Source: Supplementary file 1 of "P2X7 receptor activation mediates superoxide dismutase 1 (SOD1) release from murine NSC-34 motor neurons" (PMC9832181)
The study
The authors use NSC-34 cells (a mouse neuroblastoma x spinal cord hybrid line) transiently transfected with the ALS-linked mutant SOD1 G93A fused to EGFP. They test how extracellular ATP, acting on the P2X7 receptor, affects these cells and their SOD1.

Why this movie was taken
It is live confocal imaging of transfected cells over 20 min. Cells containing fluorescent aggregates were chosen, kept at 37 °C and incubated without or with 5 mM ATP. The file caption does not give the condition; this is most likely an ATP-treated field, but that and the exact moment of ATP addition are not stated. Single panel, fluorescence only: green is SOD1 G93A-EGFP; very bright foci are described in the paper as aggregated SOD1. Untransfected cells are not visible in this channel. One image every 30 s, 40 frames; the printed clock runs from 2:00:36 to 2:20:06 PM. Scale bar 25 µm.

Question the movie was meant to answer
Do the shape of the cells and the distribution of SOD1 G93A-EGFP change during the 20 min recording, and if so, when and where?

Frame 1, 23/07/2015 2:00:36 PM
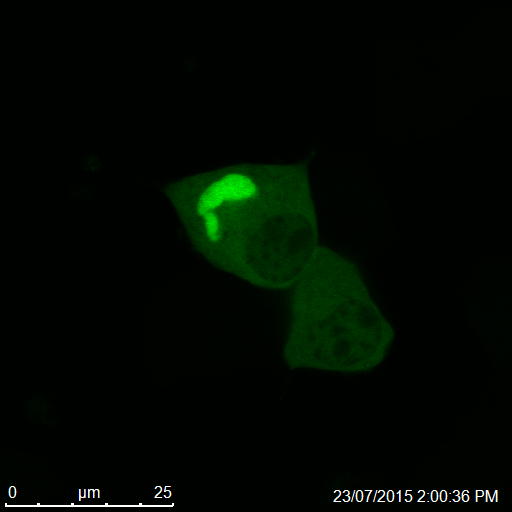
Two NSC-34 motor-neuron-like cells are expressing SOD1 G93A-EGFP, and they hold this mutant enzyme in different states. SOD1 is normally a stable, soluble cytosolic dimer that removes superoxide. The ALS-linked G93A change destabilises it, and in other work the misfolded protein collects into inclusions when chaperones and proteasomes cannot keep up. Here the upper cell has packed SOD1 into a bent inclusion about 10 µm long, with a smaller lobe at one end, in the cytoplasm away from the nucleus. It also keeps a diffuse soluble pool, while its neighbour has only the diffuse pool in this plane. In both cells the nucleus is dimmer than the cytoplasm, with darker patches that are probably nucleoli and dense chromatin that exclude the protein.

The experiment probes P2X7, a cation channel that opens at high ATP, letting in Ca2+ and Na+ and releasing K+. In other cells this can drive blebbing, cytoskeletal remodelling, vesicle release or death.

For now both cells look intact and adherent: they are angular, with tapered corners drawn out toward the substrate, smooth edges and no blebs, and the soluble SOD1 is retained. Whether ATP is already present cannot be told from this frame.

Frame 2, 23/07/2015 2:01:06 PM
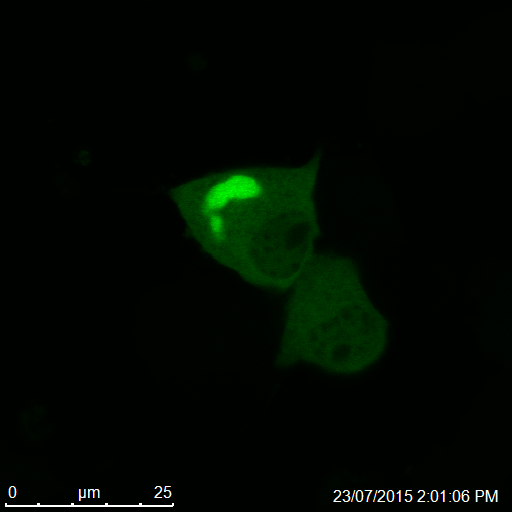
Both cells are beginning to contract. The upper cell's body narrows from about 22 to 21 µm, and its neighbour's longest span shortens from about 20 to 19 µm. Unlabelled cells across the same field do likewise in the transmitted-light view: a spindle-shaped cell shortens and rounds, and flat angular cells thicken at their edges. A response shared by cells with and without SOD1 G93A points to a common stimulus rather than to the mutant protein. Early actomyosin contraction, which P2X7-driven Ca2+ entry could trigger, would do this, although neither was measured.

The outlines fit pulling on residual anchors: the upper cell shows a longer tapered corner and small spikes along its sides, while its neighbour has a rounder nuclear end and a more drawn-out opposite corner. Neither cell has pushed out SOD1-filled blebs yet.

The inclusion's small lobe looks shorter and dimmer, but the cytosol has not brightened as it might if aggregate had dissolved. The SOD1-poor patches in both nuclei changed pattern at the same moment, so thickening cells have probably shifted relative to the slice.

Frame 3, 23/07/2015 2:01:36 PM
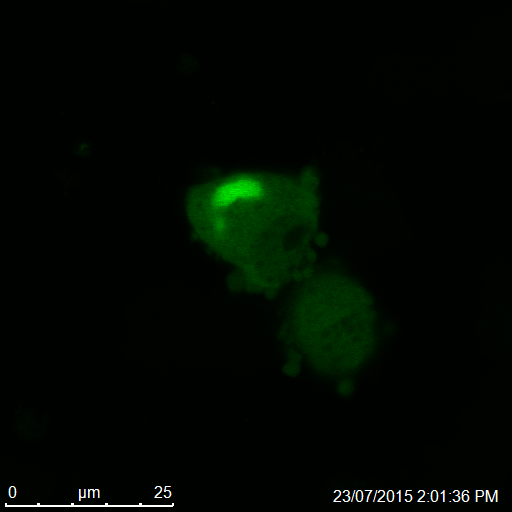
Both cells have gone from early contraction to blebbing within 30 s. They have pulled in their tapered corners and rounded up, and round blebs about 1.5-3 µm wide stud their edges. In the upper cell these cluster around the nuclear end and at a former corner; the neighbour bears them where its drawn-out corner was. Blebs form when actomyosin squeezes the cytoplasm and membrane peels off the cortex. These carry diffuse SOD1, so soluble protein flows into them, while the inclusion stays in the cell body.

Unlabelled cells in the same field start blebbing at the same time in transmitted light, so neither mutant SOD1 nor the inclusion is needed, and the stimulus is probably shared. P2X7 opened by ATP, with Ca2+ entry and Rho/ROCK-driven contraction, is a plausible cause. In other work a P2X7 agonist made HEK cells expressing the receptor bleb robustly, yet human microglia did not bleb [PMC6247771], so the response depends on cell type. No Ca2+ or receptor readout tests it here.

The inclusion's small lobe and the nuclear borders fade, probably because rounding shifts them out of the slice; dissolution is not shown.

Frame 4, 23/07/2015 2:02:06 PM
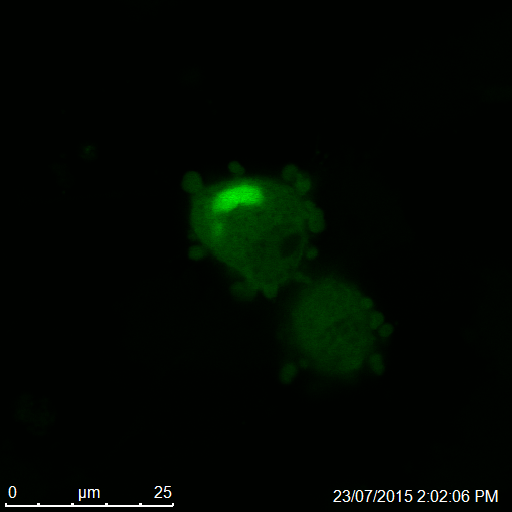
Blebbing has spread from local patches to most of the upper cell's edge and to the far side of its neighbour, so contraction probably now loads the whole cortex rather than just the retracting corners. The upper cell pushes out a bleb about 3 µm wide at the corner beside the inclusion, with smaller ones along that previously smooth side. Its body narrows by roughly 2 µm, as expected if actomyosin is squeezing cytoplasm outward, although rounding out of the slice could contribute.

Several earlier blebs, including the row facing the neighbour, are gone or reshaped. This suggests turnover: in other cells, actin reassembles under the bleb membrane and myosin pulls it back. At 30 s spacing, single blebs cannot be followed with certainty.

New blebs again fill with soluble SOD1, and both bodies retain it, arguing against gross membrane rupture. The inclusion shifts inward with the adjacent edge but keeps its bent shape, and its faint lobe persists, so aggregated SOD1 is carried along, not visibly dispersed.

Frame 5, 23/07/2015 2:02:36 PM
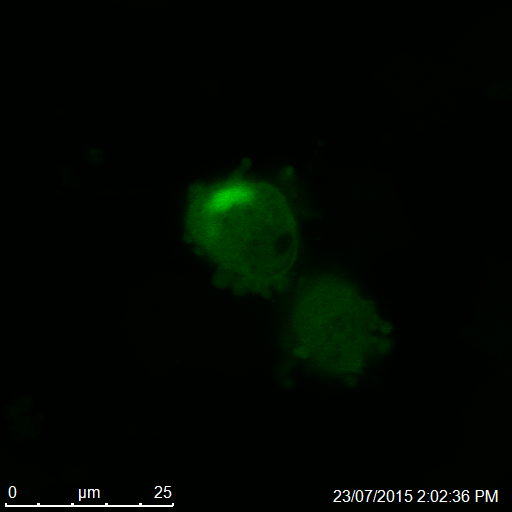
The upper cell is redistributing its blebs instead of simply adding more. Most of the blebs along its nuclear side have gone from this plane, leaving a smooth, curved edge. The nucleus now lies close beneath that edge, bounded by a thin rim of SOD1-containing cytoplasm. Blebs crowd the end facing the neighbour, and the large bleb beside the inclusion has flattened into a broad shoulder. Actin rebuilding and myosin-driven retraction would explain this, but faint wisps off the nuclear side suggest some blebs have only left the slice.

Where a two-lobed bleb sat above the inclusion, the cell now bears a stalked protrusion about 3 µm long with a rounded tip. This could be a bleb narrowing at its base or a membrane tether. P2X7 drives vesicle shedding in other cells, but nothing detaches here.

The neighbour still blebs, including on its previously smooth flank. The inclusion shifts about 1 µm with the cell body. Its blurred, dimmer edges fit defocus better than dissolution, since the cytosolic SOD1 does not clearly brighten.

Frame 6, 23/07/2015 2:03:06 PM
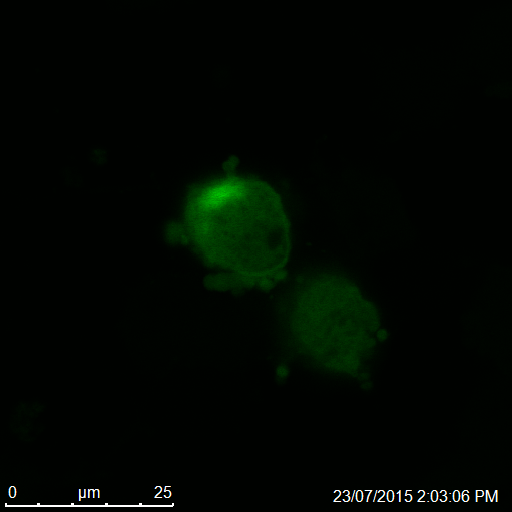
The upper cell is still blebbing, but its blebs now bulge from narrow attachments while much of the cell body is smooth and round. This probably reflects a cortex that has regained support in most places, with pressure escaping where the membrane stays loosely attached. A bleb about 3 µm wide has appeared on its flank away from the neighbour. The stalked protrusion is now two rounded lobes on a short neck, which favours a bleb that has budded again over a simple membrane tether.

At the end facing the neighbour, the blebs form a lobed shelf. Its far end is separated from the body by a dark gap, so cytoplasm there has probably moved sideways beneath lifted membrane, or neighbouring blebs overlap in this slice.

The neighbour has fewer blebs along its outer flank. A rounded body lies just off its opposite side; shedding is possible, but an out-of-plane stalk could still connect it.

The inclusion moves about 1 µm with the nuclear end and stays out of the blebs; its slight dimming does not show dissolution.

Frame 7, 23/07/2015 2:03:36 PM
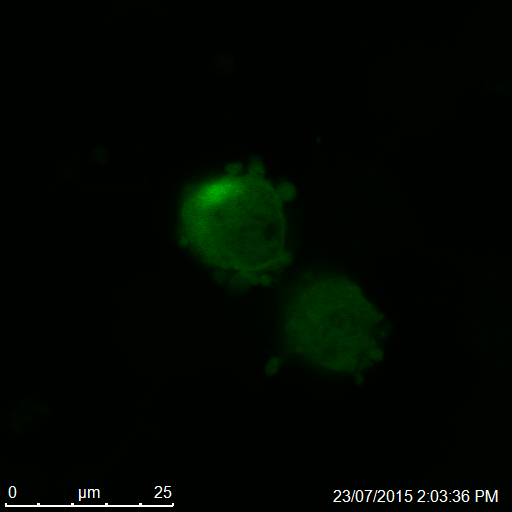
The upper cell has resumed blebbing on the nuclear side that had smoothed, so its recovered cortex there was probably only temporarily stable. A round bleb nearly 3 µm wide now bulges from that shoulder, and another fills the corner toward the neighbour. The large bleb on the opposite flank has left the plane, with only a small one nearby. This fits a cycle in which contraction persists while weak points move around the cortex, though retraction and loss from the slice look alike here.

Two blebs, one oval and one finger-like, replace the stalked pair beside the inclusion. The oval one barely touches the edge in this plane, so it may be pinching, but release is not shown. The lobed shelf has broken into separate, fainter blebs.

The neighbour again has small blebs along its outer flank. The body off its opposite side shifts about 1.6 µm, mostly sideways along the cell edge, while the cell itself moves less than 0.3 µm. It therefore moves on its own, as either a bleb on a flexible stalk or a free vesicle could. The inclusion again moves with its cell, undispersed.

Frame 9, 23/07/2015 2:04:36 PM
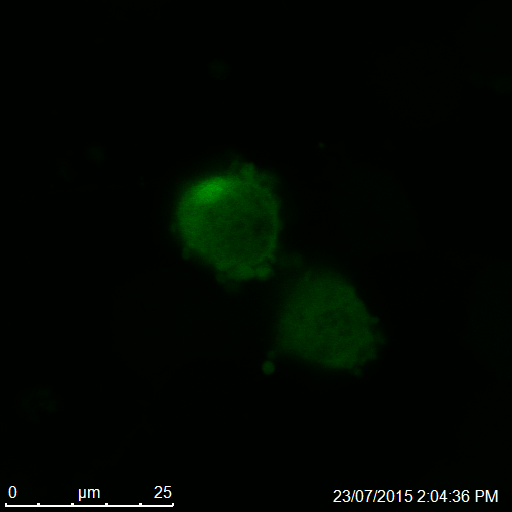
Both cells keep blebbing about three minutes after blebbing began, but the upper cell has traded large, separate blebs for smaller, crowded ones. The 3 µm bleb on its nuclear shoulder first became irregular and lobed, then faded to a dim remnant within a minute. This fits actin and myosin reassembling under the membrane and pulling it back, though the softer nuclear rim shows that focus also changed. Beside the inclusion, the oval and finger-like blebs gave way to a rounder one and then to a cluster of small lobes, so no release is seen there. Toward the neighbour, a row of distinct blebs has become lobes pressed against the body.

The neighbour keeps only small blebs on its outer flank. The round body off its opposite side shows a faint stalk to the cell's corner at 2:04:06, and now a faint spot on the same line. It is therefore probably tethered rather than shed.

The inclusion moves with its cell and looks dimmer without the cytosol brightening, so dissolution is still not shown.

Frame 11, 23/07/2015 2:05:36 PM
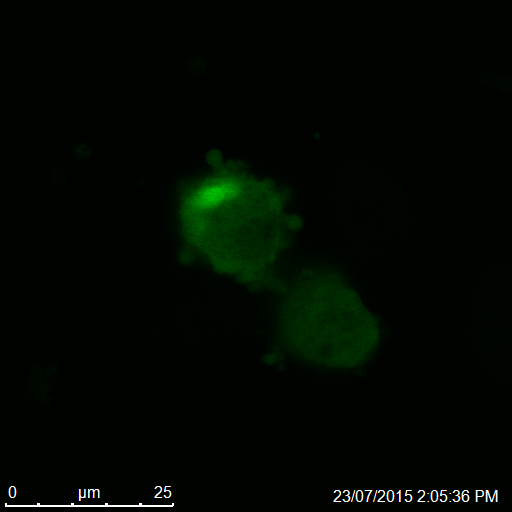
The upper cell is still under contractile pressure four minutes after blebbing began, and it now expels cytoplasm through narrow necks. Beside the inclusion, a small-tipped, curved stalk appeared, and 30 s later a round bleb about 2.4 µm wide sits near there on a knobby base. The tip may have inflated as cytoplasm entered through the stalk, but a second bleb could have replaced it. Another knob of similar size emerges from the nuclear flank. Meanwhile, a bleb about 4 µm wide on the end facing the neighbour swelled and then disappeared within a minute, which fits continuing retraction by actin and myosin.

The neighbour is calmer: its outer flank has largely smoothed, with only small knobs left near its far end, so its cortex has probably regained support there or its contraction has eased. The tethered body on its other side has become irregular, and its release is still unproven.

The inclusion looks brighter and longer again. Its earlier fading was therefore probably a focus effect rather than loss of aggregate, and it stays out of the blebs.

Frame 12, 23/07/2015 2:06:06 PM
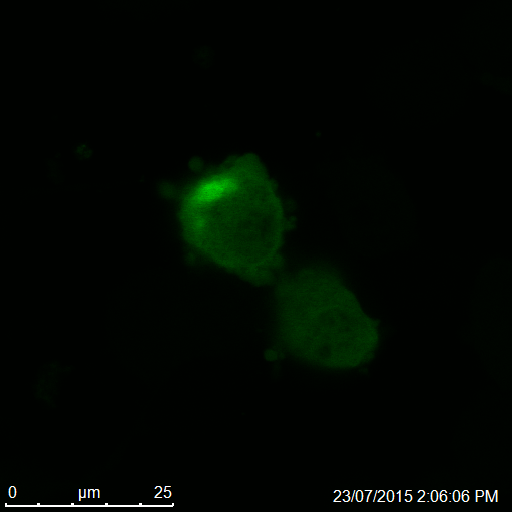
The upper cell now pushes out cytoplasm on a broad front instead of through narrow necks. Next to the inclusion, a bulge about 5 µm wide at its base and 3 µm tall replaces the knobby blebs. It is openly continuous with the body and filled with soluble SOD1, so membrane and cortex have probably given way together over a wide area, or neighbouring blebs have merged. A shifted slice could also add to its apparent size.

Elsewhere its edge has smoothed: the knob on the nuclear flank has shrunk to small remnants, and the lobes facing the neighbour have become one blunt end, consistent with cortical repair. A round bleb about 2 µm wide sits just off the inclusion side, with no visible stalk. It may be the earlier necked bleb, displaced, but release remains unproven.

The inclusion stays beside the bulge without entering it, and a second, fainter SOD1 focus sharpens along the same flank, probably from focus. The neighbour remains smooth, with its round satellite still close.

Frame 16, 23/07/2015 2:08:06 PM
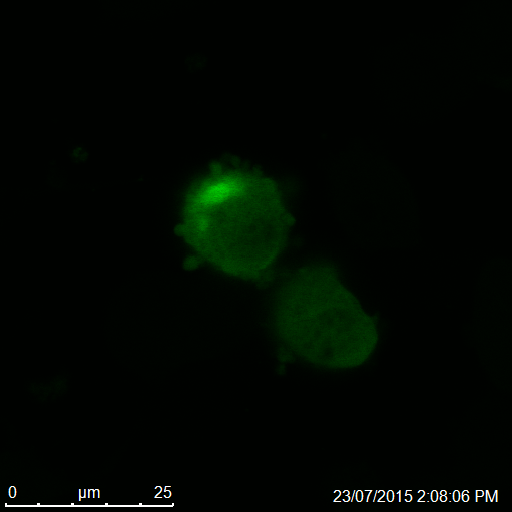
The upper cell has pulled back its broad bulge and returned to many small blebs, so its cortex can still recover a large area while contraction continues elsewhere. The bulge was gone within 30 s, leaving a nearly flat edge with knobs. That is fast for actin and myosin retraction, so part of it may have left the slice. The body is now rounder, with blebs about 1.5-2 µm wide clustered beside the inclusion and new ones on the flank away from the nucleus. This constant relocation over six minutes suggests continuing contractility rather than collapse, and soluble SOD1 is still retained.

The round body off the inclusion side was probably attached: a two-lobed bleb joined to the cell occupied nearly the same place 30 s later. The neighbour's satellite also became an elongated body against its edge, then a short chain, further supporting a tether. That cell otherwise stays smooth.

The inclusion and its fainter companion focus dim and return together, which fits focus changes; neither enters the blebs.

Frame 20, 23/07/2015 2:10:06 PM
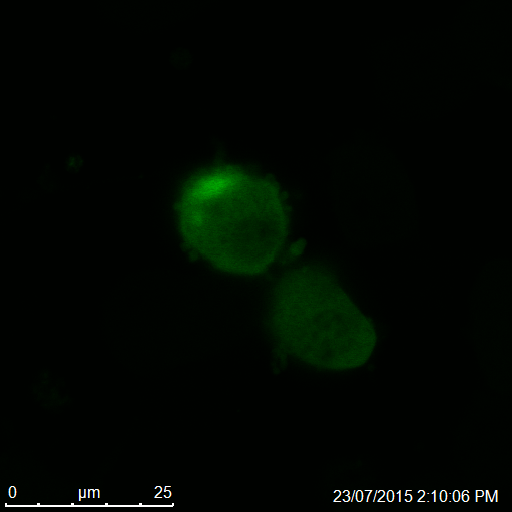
The upper cell keeps blebbing more than eight minutes after contraction began, but the active zone has moved from the inclusion side to the nuclear flank. Knobs there grew into a crowded row within a minute, then mostly flattened, leaving a rounder body with small remnants. This fits contractile pressure finding new weak points while actin and myosin repair old ones.

At the corner facing the neighbour, a bleb about 1.5-2 µm wide formed on a narrow neck. Thirty seconds later an oval SOD1-containing body lies in the gap between the cells, with no neck visible. This is the strongest candidate yet for shedding, which P2X7 promotes in other cells, but earlier satellites proved probably tethered and the neck may have left the slice.

Above the inclusion, a faint process about 3-4 µm long has persisted for roughly a minute, longer than most blebs, so it may be a membrane tether.

The neighbour stays smooth with its satellite chain. Soluble SOD1 remains in both cells, and the inclusion stays intact in the cell body.

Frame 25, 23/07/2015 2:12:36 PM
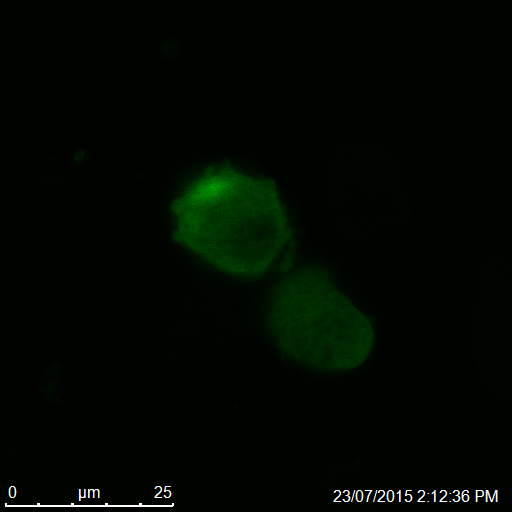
The upper cell is still contracting and blebbing 11 minutes after onset, but its outline has become angular, with straight edges between corners where most blebs now sit. A tense, repaired cortex pulling between residual attachment points would probably give this shape; a slice nearer the substrate could also contribute. On the nuclear flank, a knob about 2 µm wide vanished within 30 s, while the neighbouring shoulder bulged for over a minute before flattening into a corner, so repair speed varies locally.

The oval body between the cells, my strongest shedding candidate, now looks weaker: it faded within a minute, then a necked bleb joined to the upper cell's corner occupied nearly the same place. The faint process above the inclusion lasted at least another 90 s before short blebs replaced it, still compatible with a tether.

The neighbour's outer flank dents inward, by about 1 µm at 2:11:06, then eases to about half that. An unlabelled cell lies against this flank in transmitted light, so contact probably shapes the dent. Its satellite chain shrank to a stub against its edge, consistent with retraction. The inclusion and its companion focus dim slightly, without the cytosol brightening, and both stay in the body.

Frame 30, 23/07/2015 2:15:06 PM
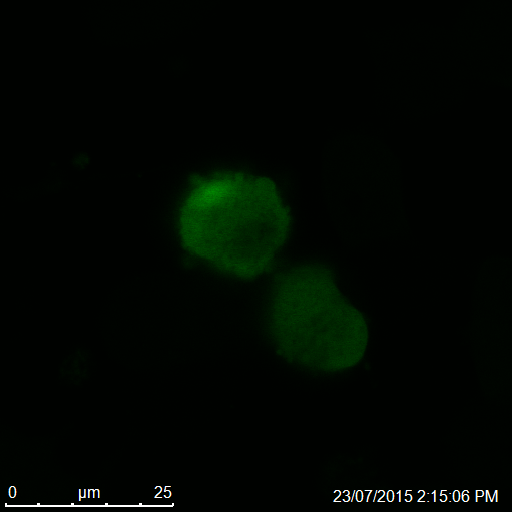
The upper cell goes on cycling blebs nearly 14 minutes after onset, without settling into a single active zone. On its nuclear flank, a round knob about 2 µm wide on a short neck is gone within 30 s. A small point then stands nearly 2 µm away along the edge, and it too is gone after another 30 s. The point may be the knob's remnant, pulled back by actin and myosin, or a separate bleb. On the opposite flank, a necked bleb disappears within 30 s, and a broader one of about 3 µm then forms nearby and also vanishes. In other cells full retraction usually takes 1-2 min [PMC4632591], so some of these may have left the slice instead.

The cell ends rounder, with small knobs above the inclusion and a rounded bulge at the neighbouring corner. Its angular outline was therefore short-lived, which weakens my idea of persistent anchors holding those corners.

The body between the cells faded, leaving release unproven. The neighbour stays largely smooth but keeps a dent of about 0.8 µm where an unlabelled cell lies against it. The inclusion stays in the body, and its late blurring fits defocus because soluble SOD1 does not brighten.

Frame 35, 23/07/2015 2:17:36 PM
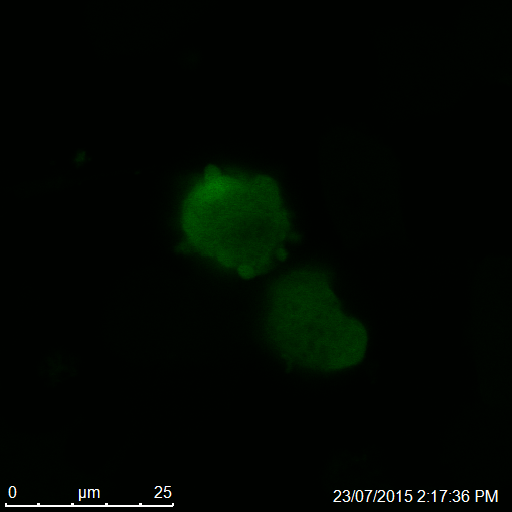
The upper cell goes on blebbing 16 minutes after onset, and it repeatedly blebs along the edge next to the inclusion. There, small knobs gave way to a finger-like bleb about 2 µm wide, which vanished within 30 s. Another then formed about 2 µm along the edge, close to where one of the earlier knobs had been. Membrane in this stretch probably reseals only weakly to the cortex between cycles. Its nuclear flank also pushed out a knobby protrusion 3-4 µm long that was gone 30 s later. Rounded blebs gather at the end facing the neighbour; one looks detached, but its neck may lie outside the slice.

The neighbour stays largely bleb-free, but the dent already present in its outer flank deepens from about 0.6-0.8 to 1.3 µm, leaving a rounded lobe at its far end. The dent lies where an unlabelled cell abuts it, so pressure from that cell is as likely as uneven cortical contraction; a shifted slice could contribute.

The inclusion sharpened and then blurred at the base of the new bleb. Soluble SOD1 did not clearly brighten, so defocus still fits better than dissolution, and nothing shows aggregate entering the bleb.

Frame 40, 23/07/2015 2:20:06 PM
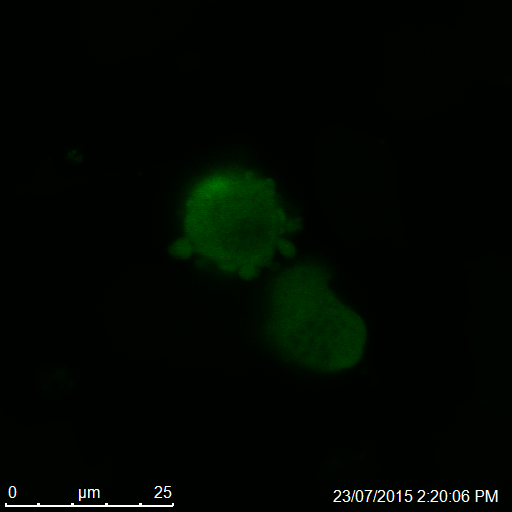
The upper cell is still cycling blebs nearly 19 minutes after onset, with no sign of collapse or recovery. The flank away from the nucleus re-blebs at one corner: a bleb about 3 µm wide appears, is gone from the plane 30 s later, and a similar one bulges within 2 µm of the same place a minute after that. This supports local weak membrane-cortex attachment. On the nuclear flank, necked blebs replace one another. A spot above the inclusion looks detached, but release remains unproven.

The neighbour stays bleb-free and keeps its dent, which is broader but still about 1 µm deep, so this is a lasting shape set up against the adjoining unlabelled cell. In transmitted light other unlabelled cells have also smoothed while one flattened cell still blebs. Sustained blebbing therefore varies without mutant SOD1, perhaps through receptor level or cortical strength.

The inclusion remains a blurred SOD1-rich patch on the same side of the body, with brightness that fluctuates without recovering its earlier level. Complete dispersal is unlikely because the patch persists; partial loosening cannot be excluded. Both cells still retain soluble SOD1, so repeated blebbing has not caused obvious gross rupture.

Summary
Mutant SOD1 G93A occupies two states in these NSC-34 cells: a soluble pool in both and a large inclusion in the upper one. At 2:00:36 both cells were spread and angular. By 2:01:06 both were starting to contract, and by 2:01:36 they had rounded up and begun blebbing. Unlabelled cells in the transmitted-light view of the same field did so at the same time, so mutant SOD1 is not needed. Actomyosin contraction probably drives this by squeezing cytoplasm under membrane detached from its cortex. Opening of P2X7 by ATP, with Ca2+ entry, is a plausible trigger, but neither was measured.

Soluble SOD1 flowed into the blebs while the inclusion stayed in the body. The neighbour's flank had largely smoothed by 2:05:36; from about 2:11 it carried a lasting dent, 0.5-1.3 µm deep, where an unlabelled cell abuts it. The upper cell, about 22 µm wide at the start and 17 µm from 2:02:36, kept blebbing until 2:20:06. Many of its blebs left the plane within 30-60 s. In other cells blebs expand over 10-30 s and retract over 1-2 min [PMC4632591], so retraction and loss from the slice probably both contribute. Both cells retained soluble SOD1, arguing against gross rupture.

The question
The movie answers this partly. Cell shape clearly changes: both cells are angular at 2:00:36, starting to contract at 2:01:06, rounded and blebbing at 2:01:36, and heavily blebbed at 2:02:36. Only the upper of the two labelled cells still blebs at 2:20:06, on several parts of its edge.

SOD1 distribution changes clearly only for the soluble pool, which fills the blebs. The inclusion's peak falls to less than half by the end. It recovered several times before about 2:16 but not afterwards, while the cytosol stayed level after a small early fall. The inclusion first held a large share of the in-plane SOD1 signal, so wholesale dissolution should have brightened the cytosol. Defocus from rounding therefore explains the fading better, though partial loosening remains possible, especially late. Release of SOD1 is unproven, and without a stated condition or an untreated control the change cannot be assigned to ATP.

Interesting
The cells started together but diverged: the neighbour calmed within about four minutes, while the inclusion-bearing cell kept blebbing. Unlabelled cells diverge too: several smooth over while one flattened cell still blebs at the end. Sustained blebbing therefore does not require an inclusion, and receptor level, cortical strength or cell contacts are likelier causes. The divergence is clear, its cause unknown. Imaging Ca2+ and myosin in many cells with and without inclusions, with P2X7 and ROCK inhibitors, would test this.

The upper cell re-blebbed within about 2 µm of earlier sites, notably next to the inclusion between 2:16 and 2:17:36 and at the opposite flank's corner near the end. Membrane-cortex attachment may stay weak there after retraction. I am moderately confident; faster volumetric imaging of ezrin, F-actin and membrane would test it.

Blebs appear to sort SOD1 by state, admitting the soluble pool and excluding the visible inclusion. Any vesicles shed from them might then carry mostly soluble mutant protein. Exclusion is well supported in this plane, but small oligomers would be invisible. Z-stacks and biochemical analysis of collected vesicles would test it.

